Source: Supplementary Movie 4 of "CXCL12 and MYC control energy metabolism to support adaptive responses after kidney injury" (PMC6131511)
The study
The authors film the tubules of the embryonic zebrafish kidney (pronephros) during normal development and after laser injury, and test what the chemokine Cxcl12a, its receptor Cxcr4b and the transcription factor Myca do there.

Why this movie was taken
It is part of the analysis of cell behaviour in the developing pronephros without injury. A living cxcr4b:H2B-RFP; cldnb:GFP double transgenic embryo is imaged by confocal microscopy from 48 hpf. GFP (green) labels the membranes of pronephric duct cells; RFP (red) labels the nuclei of cells expressing cxcr4b, so red nuclei may also lie outside the duct. The legend's heading names cxcl12a(-/-) and cxcr4b(-/-) embryos, but its text says the embryo shown is cxcl12a(+/-). Single panel, a 3D view in a gridded box; cranial is left. 37 frames; the printed clock runs from 0 to about 8 h 28 min, so about 14 min per frame if evenly spaced. Scale bar 10 µm.

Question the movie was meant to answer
How do the cells of the uninjured pronephric duct behave over these hours; do they move, and if so in which direction, how far and how fast?

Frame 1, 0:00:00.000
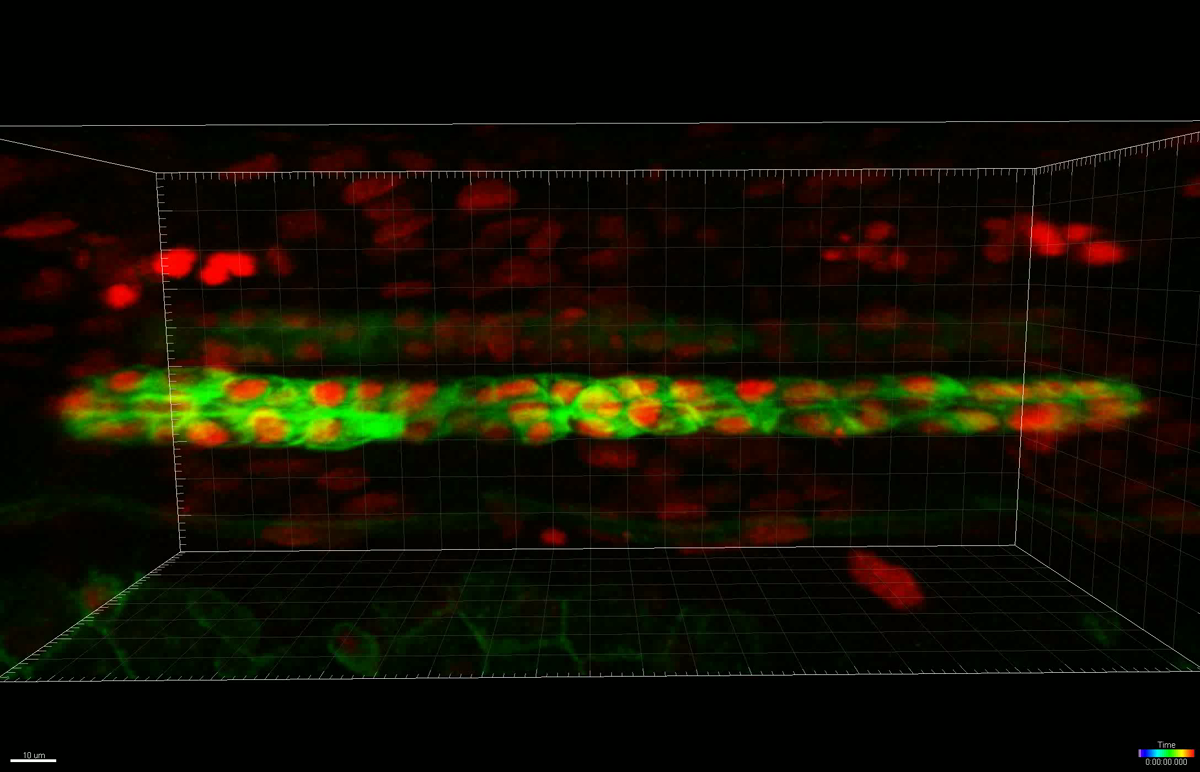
The pronephric duct is an epithelial tube that carries filtrate and modified urine from the head-end glomerulus caudally to the cloaca, while its cells reclaim solutes. Here cldnb:GFP outlines the duct cells and H2B-RFP marks nuclei of cells with cxcr4b promoter activity. In other zebrafish work, pronephric cells migrate collectively toward the head, against the urine flow, while remaining joined as an epithelium [PMC3399848, PMC9322613]. The movie asks whether uninjured duct cells do this here, and how fast; the wider study tests whether Cxcl12a–Cxcr4b signalling contributes. By the legend text this embryo keeps one working cxcl12a copy, so it cannot show what complete ligand loss does.

At about 48 hpf the duct is a continuous, intact tube, roughly 15 µm thick, with nuclei lined up mainly along its two walls, as expected of a single cell layer around a narrow lumen. Many duct nuclei carry RFP at differing strengths, so the receptor gene is, or recently was, active; stable histone-RFP does not report signalling. Strongly GFP-labelled cells near the cranial end offer landmarks for tracking. The fainter parallel tube is possibly the opposite duct, and the large polygonal outlines are probably skin.

A faint GFP strand runs along the other side of the duct and is probably the lateral line. That line follows the horizontal myoseptum [PMC8631670], dorsal to the duct, so the strand side may be dorsal; the legend does not say, and I locate cells by these two structures instead. One frame cannot establish movement.

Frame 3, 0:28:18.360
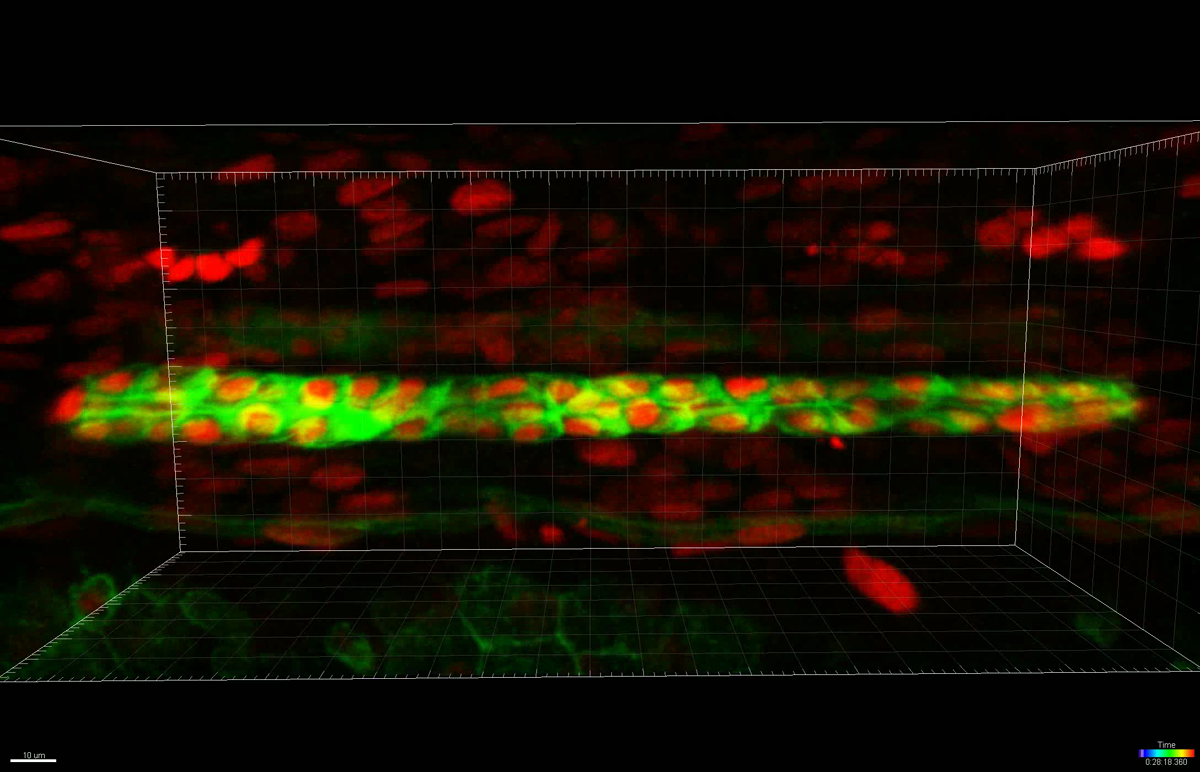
The duct epithelium begins to shift cranially as a connected sheet, and its whole visible length already takes part, though the movement is still small. Nuclei at the cranial and caudal ends advance by roughly 2–2.5 µm in 28 min and mid-duct nuclei by about 1.5–2 µm. Nuclei outside the duct drift cranially by 0–1.5 µm, so the duct's own progress is perhaps 1–2 µm, or about 2–4 µm/h, with no clear leader yet.

Neighbouring duct cells keep their order and the tube shows no gap, which fits collective movement with junctions maintained; whether crawling or stretching of the tube drives it cannot be told yet.

The intensely RFP-positive, GFP-negative cells beyond the parallel tube behave differently: they regroup into a chain, and some appear or vanish between time points. They are probably motile leukocytes or other blood-lineage cells, which express cxcr4b in other work, and should not be used as fixed references for duct migration.

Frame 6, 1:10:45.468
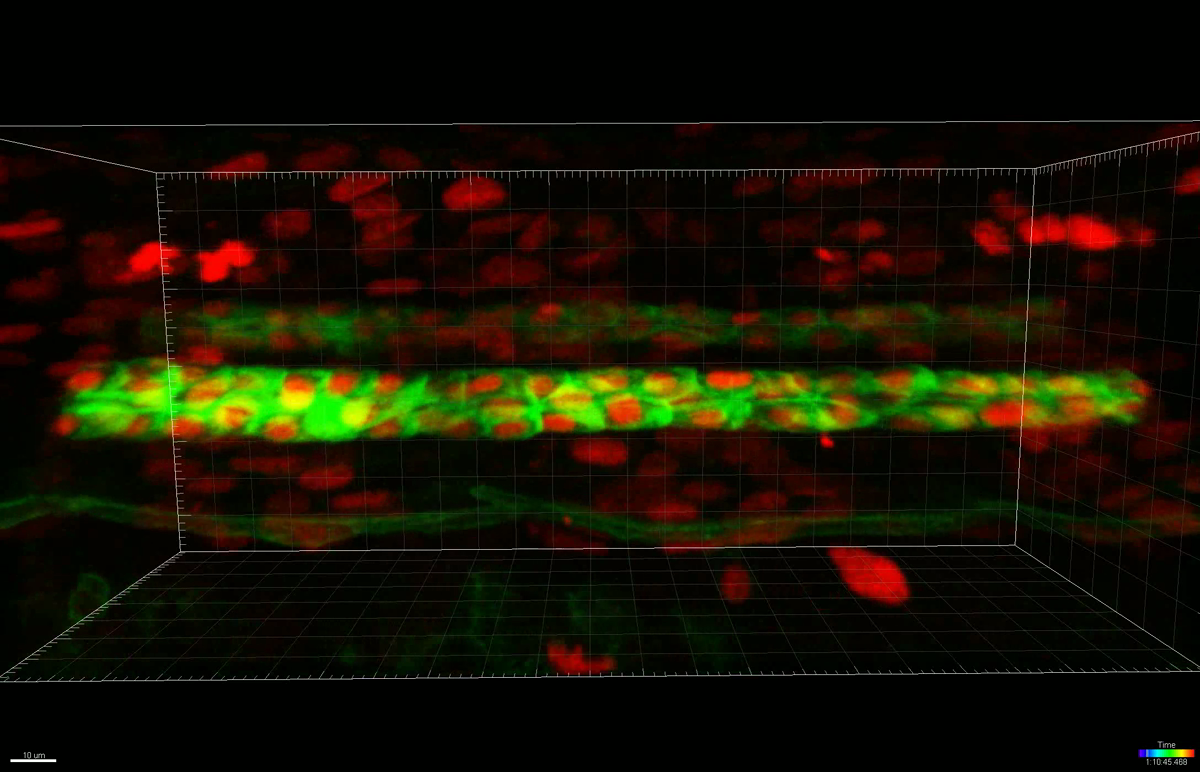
The duct epithelium keeps advancing toward the head, now faster and unevenly along its length. Over 42 min, cranial nuclei near the strongly GFP-labelled cells move about 5 µm, mid-duct nuclei about 4.5 µm and caudal nuclei about 3 µm. Nuclei outside the duct, and the probable lateral line strand, drift cranially by roughly 1.5 µm, leaving a net advance of about 4–5 µm/h in the cranial and middle duct and about 2 µm/h caudally. The tissue drift therefore cannot explain all of the movement.

Neighbouring cells largely keep their order and the wall stays closed, so they probably slide along the surrounding tissue while their junctions hold. The cranial lead lengthens the tracked stretch of duct by about 1.5%, a small but measurable stretch.

The parallel tube now shows paired rows of RFP nuclei, supporting the opposite duct. It also moves headward, by about 6 µm cranially and 3 µm caudally, so both ducts advance with the same lag. It sharpens as the skin outlines fade, suggesting that the imaged depth shifted rather than that expression changed.

The RFP-bright chain beyond the opposite duct splits into two clumps, and other bright nuclei, one irregular, appear on the strand side, consistent with motile leukocytes.

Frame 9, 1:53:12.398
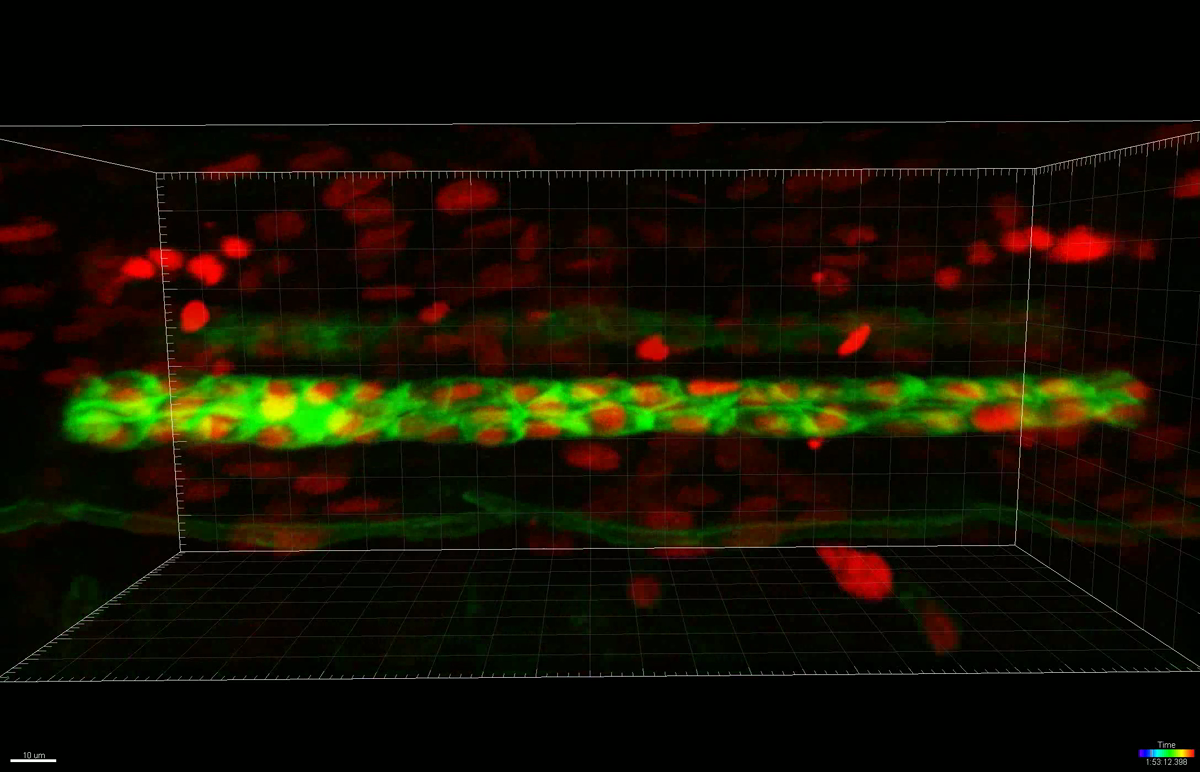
The duct epithelium continues its cranial advance at an unhurried pace, still as one closed tube. Over 42 min the strongly GFP-labelled cells and mid-duct nuclei move about 3.5–4 µm headward, while the caudal nuclei move only about 2 µm. Surrounding nuclei drift cranially by 1–1.5 µm, leaving a net 2–3 µm (roughly 3–4 µm/h) for cranial and mid-duct cells and perhaps 1–2 µm/h caudally. Neighbours keep their order, supporting collective migration rather than cell mixing. The caudal lag lengthens the tube by roughly another 1%, and the opposite duct shows the same lag. Cells ahead may pull on followers, but a strain shared by both ducts could also be a deformation of the whole trunk.

The RFP-bright cells seem to be more than one population, so I would qualify my "motile leukocytes" reading. The groups beyond the opposite duct loosen into separate nuclei but stay in place. Rounded or elongated nuclei between them and the duct come and go between time points, more like passing blood cells. On the strand side, one fainter cell shifts about 17 µm headward, much farther than the duct, and is probably crawling.

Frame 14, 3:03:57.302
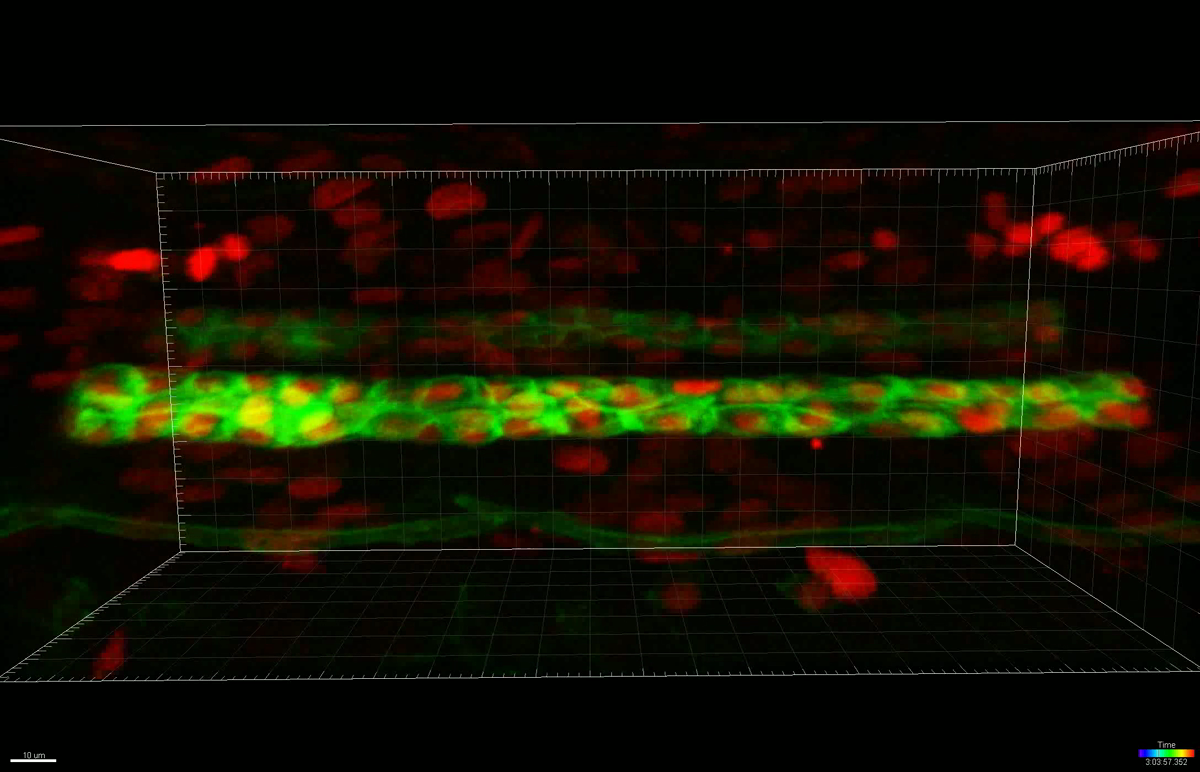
The pronephric duct epithelium keeps moving headward as one intact sheet, but apparently more slowly. Over 71 min the strongly GFP-labelled cells and mid-duct nuclei advance about 4.5–5 µm, and the most caudal nuclei about 3–4 µm. Surrounding nuclei and the probable lateral line strand drift cranially by about 2 µm, leaving a net advance of roughly 2–2.5 µm/h for cranial and mid-duct cells, and nearer 1–1.5 µm/h caudally. With drift this large relative to the movement, the slowing is tentative.

The caudal lag recurs, and the tracked duct is now nearly 4% longer than at 0:28, so the early stretching is real although its cause is not visible. The opposite duct again advances with the same lag. Neighbours still keep their order and no gap opens, so the junctions probably hold while cells shift along their substrate.

The three bright rounded or elongated nuclei between the duct and its opposite are gone within one time point and stay gone, as expected of passing blood cells. The bright groups beyond rearrange locally but remain in place. On the strand side, RFP-positive cells change position and shape beside a large cell that drifts only slightly, consistent with motile leukocytes.

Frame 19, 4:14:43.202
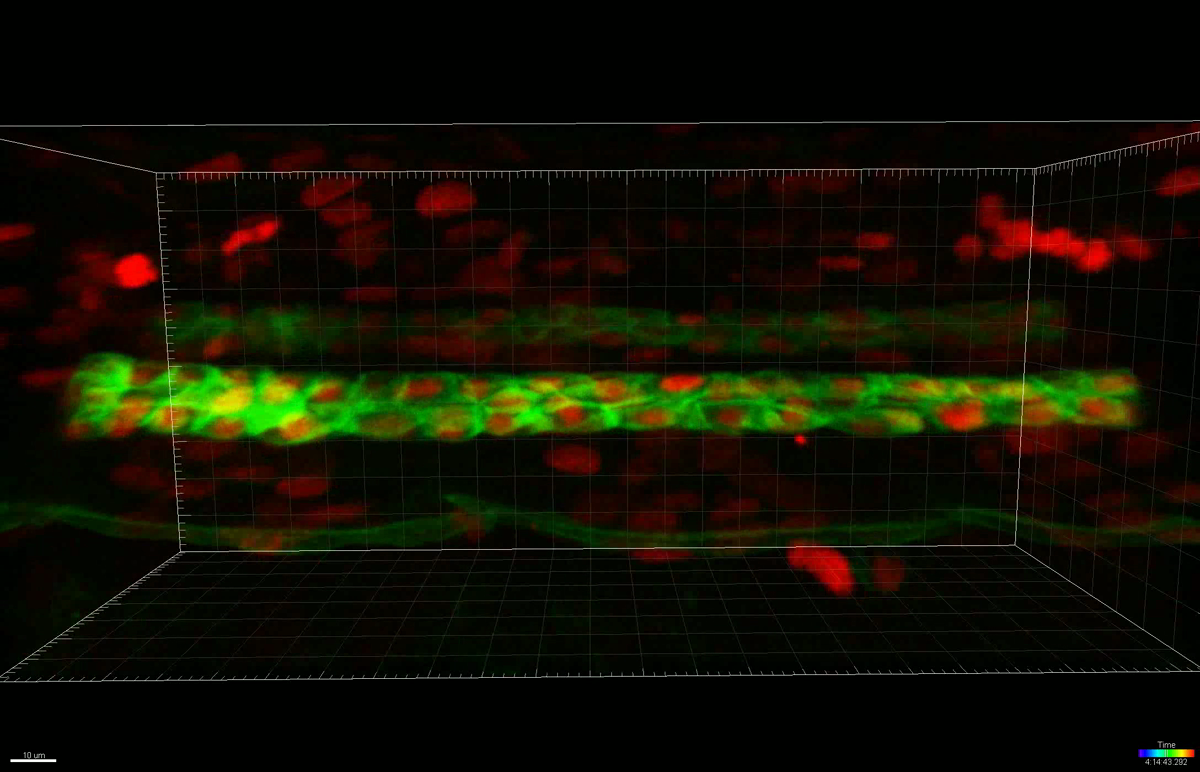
The duct epithelium is still sliding headward as one closed tube, at about the same modest pace. Over 71 min, cranial nuclei advance about 5 µm, mid-duct nuclei about 4 µm and caudal nuclei about 4–4.5 µm. Nuclei outside the duct and the probable lateral line strand drift cranially by about 1–2.5 µm, leaving a net of roughly 2–3 µm/h. The cranial lead persists, but the caudal cells no longer trail the middle and the duct stops lengthening; the opposite duct has lost its caudal lag too. Near the cranial end the GFP outlines look more oblique, perhaps because cells tilt as they crawl, though a small change in depth could do the same.

Beyond the opposite duct, the cranial RFP-bright pair travels about 7 µm caudally while thinning, against both duct and drift, so those cells are probably motile, not strictly "in place". Bright nuclei between the two ducts, and one thin curved RFP streak, appear at single time points, consistent with passing blood cells. A bright, fragmented or lobed nucleus advances headward along the strand by several micrometres, faster than the drift, as a crawling cell would.

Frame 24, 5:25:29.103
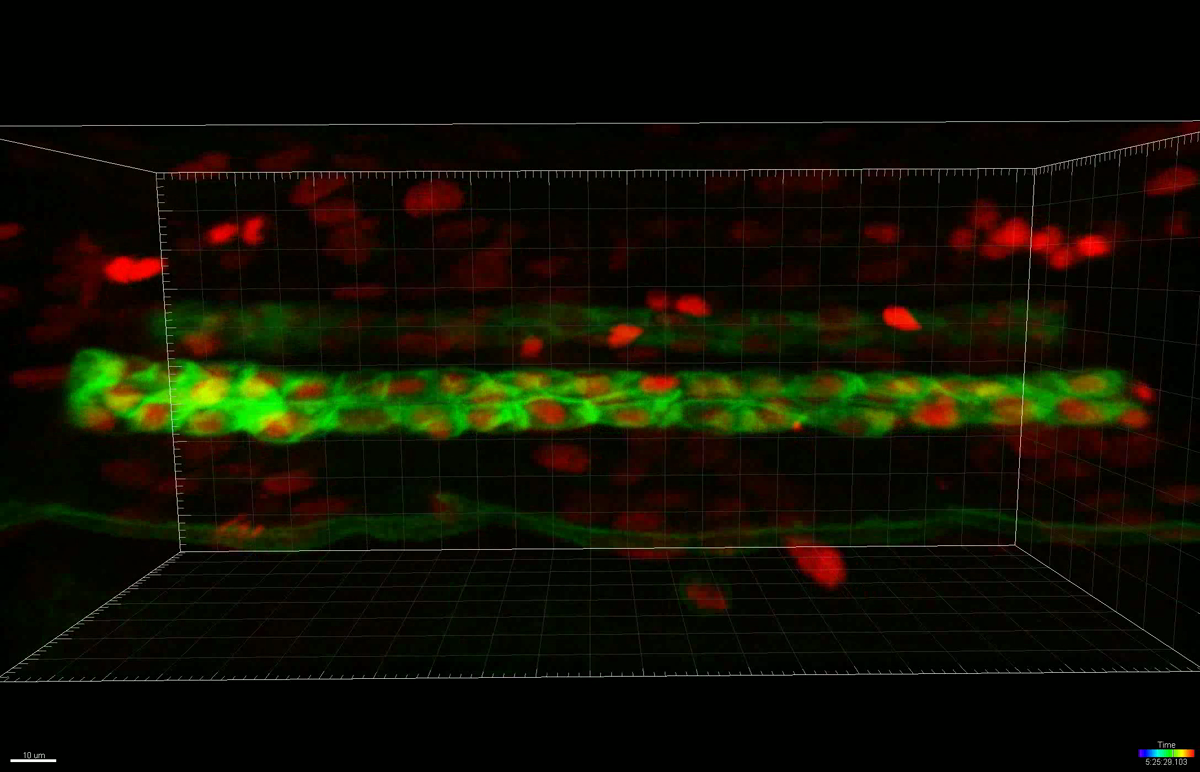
The duct epithelium keeps sliding headward as one closed tube, now with the followers slightly ahead. Over 71 min, nuclei near the strongly GFP-labelled group and in mid-duct advance about 3.5–4 µm, and the caudal ones about 4.5 µm. Surrounding nuclei drift cranially by about 1.5–2.5 µm, leaving a net of roughly 1.5–2.5 µm/h. The earlier caudal lag has reversed and the duct shortens by nearly 1%, so the stretching was a passing phase rather than a lasting pull by front cells. The opposite duct's caudal part also speeds up. Neighbours keep their order, as expected of coordinated sliding with junctions intact. Two RFP nuclei also emerge at the caudal end, perhaps followers moving into view, though they lack clear GFP.

About five bright nuclei appear together around the opposite duct within one time point, again more like passing blood cells than resident epithelium. Beyond it, the cranial chain separates into two nuclei, but because it was a pair earlier this is probably not division, and the brighter nucleus cranial to it bends into a two-lobed shape. On the strand side, the large RFP-bright cell hardly moves; the fainter cell beside it vanishes and a similar one appears farther cranially, perhaps by crawling.

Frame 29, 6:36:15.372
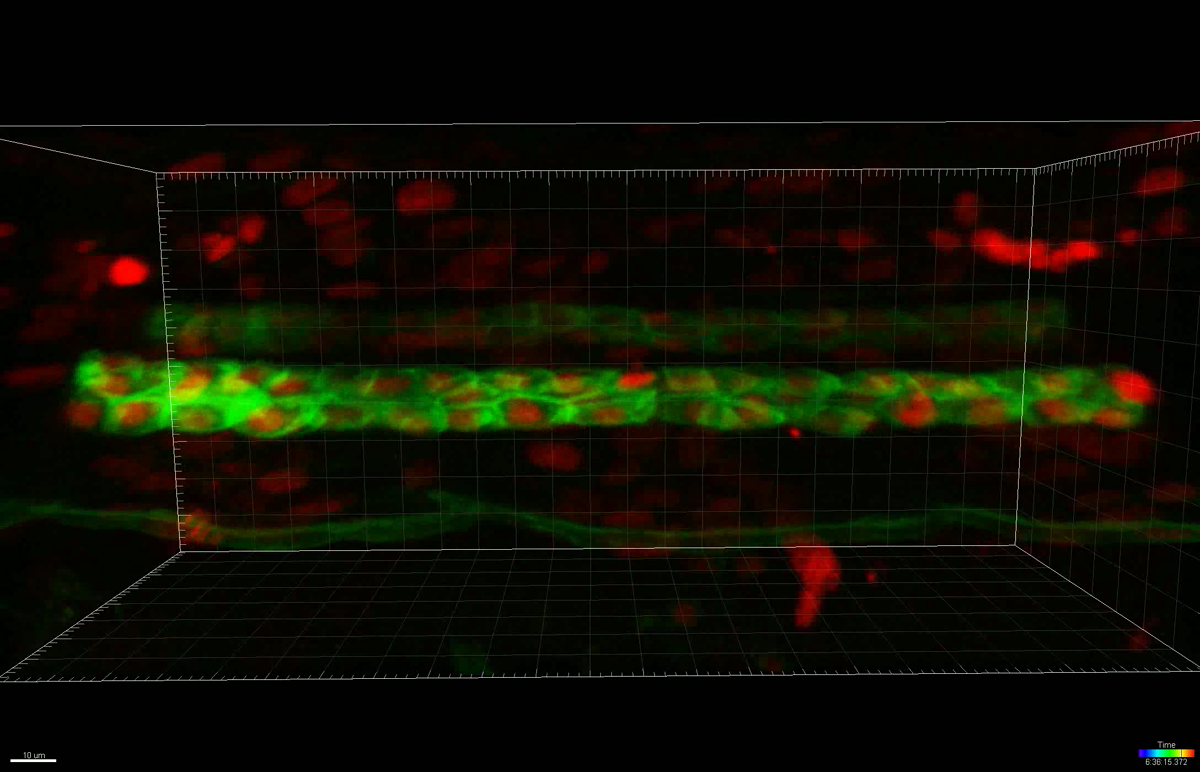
The duct epithelium keeps sliding headward as one closed tube, but the middle and caudal parts now clearly outpace the front. Over 71 min, mid-duct and caudal nuclei move about 4.5–5 µm, while those in the strongly GFP-labelled group move mostly 2–3.5 µm. Outside nuclei drift cranially by about 1–2 µm, leaving a net of roughly 2.5 µm/h behind and 1–1.5 µm/h at the front. Followers are catching up and compacting the tube by about another 1%, reversing part of the earlier stretch; the opposite duct does the same. A small RFP-positive speck at the duct's strand-side edge barely moves while nuclei pass it, fitting sliding along the substrate, although it also lags the drift and so is not a fixed landmark. At the caudal end, a bright nucleus emerges progressively, probably a follower moving into view.

The bright nuclei around the opposite duct vanish within one time point, again fitting blood flow. The lobed nucleus on the probable lateral line moves about 9 µm farther headward, well beyond the drift, so it is probably crawling. The large strand-side RFP-bright nucleus, long oval, develops a tail late, as if squeezing through tissue, though a second overlapping cell is possible.

